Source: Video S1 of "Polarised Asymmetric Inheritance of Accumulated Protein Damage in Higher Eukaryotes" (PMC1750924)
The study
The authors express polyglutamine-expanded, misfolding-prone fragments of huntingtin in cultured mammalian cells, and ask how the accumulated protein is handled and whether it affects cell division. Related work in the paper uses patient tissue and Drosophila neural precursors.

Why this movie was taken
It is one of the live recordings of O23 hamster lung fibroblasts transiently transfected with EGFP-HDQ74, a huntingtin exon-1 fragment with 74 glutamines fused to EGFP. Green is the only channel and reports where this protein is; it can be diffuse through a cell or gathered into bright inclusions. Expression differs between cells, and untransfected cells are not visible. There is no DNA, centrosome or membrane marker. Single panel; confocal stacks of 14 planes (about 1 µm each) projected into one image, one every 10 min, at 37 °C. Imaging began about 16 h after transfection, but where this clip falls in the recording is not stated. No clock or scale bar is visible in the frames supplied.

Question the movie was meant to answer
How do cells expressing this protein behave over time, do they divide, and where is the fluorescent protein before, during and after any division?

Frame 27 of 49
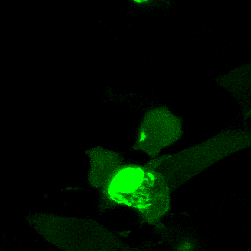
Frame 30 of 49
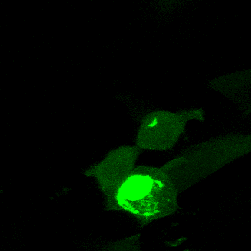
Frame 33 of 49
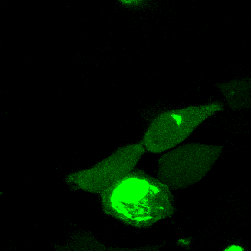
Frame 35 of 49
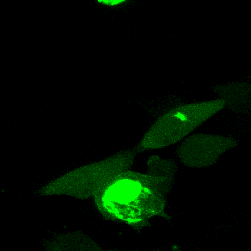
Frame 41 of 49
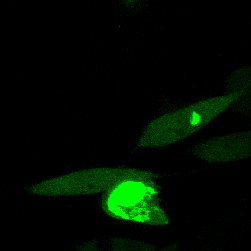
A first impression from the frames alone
A small aggregate passes whole to one presumed daughter while the other stays visibly aggregate-free for about four hours. Frames: one focus precedes the probable division, and one focus is seen afterwards, in one sister only, while both sisters carry similar diffuse HDQ74. The other sister shows no resolved focus by the end. Inference: one division turns one cell state into two, seeded and unseeded, from nearly the same soluble pool. This would fit aggregation limited by nucleation rather than by concentration, so inheriting a seed may decide a cell's later aggregate load. One event cannot show any bias toward a particular daughter.

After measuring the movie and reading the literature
One daughter inherits the clump, its sister none
In the one division followed here, a hamster cell's single small clump of mutant huntingtin passed to one daughter and kept growing, while in the visible part of the sister, with about as much dissolved protein, no comparable clump was seen for about four hours; the source paper already shows this same division, and it cannot tell us why the sister stayed clear.

A hamster fibroblast with diffuse mutant huntingtin forms one small bright focus, rounds up, and becomes two bodies at frame 25. This is one division. What it cannot test comes first: there is no centrosome marker, no second pair to time, and no way to see foci well below the size of the mother's first one or hidden by the saturated neighbour.

What is seen is clear. The focus carries about 4100-4700 intensity units in the three frames before separation and 4300-7300 in the three after it, always in one daughter. The bodies replace the mother and stay joined by a thin bridge. The inherited focus grows about fivefold by frame 49, a lower limit because it saturates. Over frames 35-49 the sister has 0.91-1.19 times the seeded cell's diffuse level. Her strongest spot (z 4.2-9.3) is about what focus-free cytoplasm gives (5.2-8.3), while the real focus gives 26-39. Focus-free daughters in S6 reach 10.5 on the same kind of score, so her highest values are not evidence of a focus.

In other movies a dominant inclusion goes to one daughter's side in 3 of 3 (S2, S3, S4). The lasting emptiness of the sister does not repeat: in the only other movie long enough, S2, she shows small foci within 10-30 minutes and they grow. In the multiple-inclusion cell of S5 both daughters carry inclusions.

The proposed mechanism, seeded and unseeded fates set by nucleation rather than concentration, is untested. Measured alike, the mother was at 50-59 before her focus was segmented and 56-68 with it, and the sister was at 47-61 without one. That fits chance onset. It also fits a wait no longer than expected, since the mother herself sat at that level without a segmented focus for at least an hour, and a hidden small focus is possible.

The source paper reports the event. Figure 3A is this cell, frames 21 to 40, with both daughters arrowed. Its fixed cells show one inclusion at one pole and one labelled daughter of a joined pair (Figs 2 and S2B). The text says one daughter inherits the protein and that many inclusion-free daughters later formed their own aggresomes. Threshold, weakly concentration-dependent onset, and growth from a nucleating core are described for huntingtin in yeast. My additions are a growth rate and a matched sister level for one pair. The finding is real and ordinary for this paper.

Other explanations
1. Small or hidden focus in the sister: about 0.3. FOR: half-size planted foci are often missed; the bright neighbour covers part of the cell. AGAINST: over f35-49 residuals are similar to focus-free cytoplasm of the seeded cell (sister maximum 9.3, control 8.3, so slightly above it in a few frames).
2. Too short a wait, or level drifting below threshold: about 0.35. FOR: the mother herself was without a segmented focus for at least f10-15 at the sister's level; diffuse signal falls in both cells late (45 or below in the seeded cell from f44, apart from 48 at f49). AGAINST: the sister is not dimmer than the seeded cell in most frames. Levels are 8-bit, projected and thickness-dependent.
3. One inclusion on one centrosome, with no seeding rule: compatible with the best account and sufficient for the asymmetry.
4. Not sisters: about 0.03. AGAINST: continuity, bridge, and the authors' arrowheads on the same two cells.
5. Projection or display artefact: about 0.02. AGAINST: the focus is carried with the cell through the series.

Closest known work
Nearest: PMC1750924 (opened), the same movie and event; what is left as new is only the measured growth rate and matched sister diffuse level for one pair. PMC8368079 (opened in passages): yeast mHttex1-GFP in cells and their progeny; a threshold concentration is needed, time to inclusion is not strongly concentration-dependent, and a stable core nucleates growth; differs in organism and in not comparing sisters of a seeded mammalian division. Not opened, search openings only: PMC1750936 (synopsis of the source paper), PMC10624427 (polyQ nucleation frequency against concentration in cells), PMC4117435 (yeast Htt103Q segregation).

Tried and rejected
Corrected from my first draft: the mother's f1-15 whole-mask mean (39-48) and the ring level beside the focus (65-70) are not comparable with the sister's mask median; a check re-measured the mother the same way (50-59 at f10-15). Sink test: the seeded cell is a median of about 8% dimmer, but thickness and focus are uncontrolled, so no depletion is claimed. Sister ratios before f35 rejected (mask leaks or marginal masks). Hand boxes for the sister in a check rejected where they read background. Tracker lost the focus at f25 and f34; f25 re-measured by hand, f34 left out of the fit. The z statistic is imperfect: in focus-free S6 daughters it reaches 10.5 in the division frames, so z below about 10 is not evidence of a focus. A first S6 measurement failed on an empty mask and was rerun. No consistent focus found before f16, but the search masks there were poor.

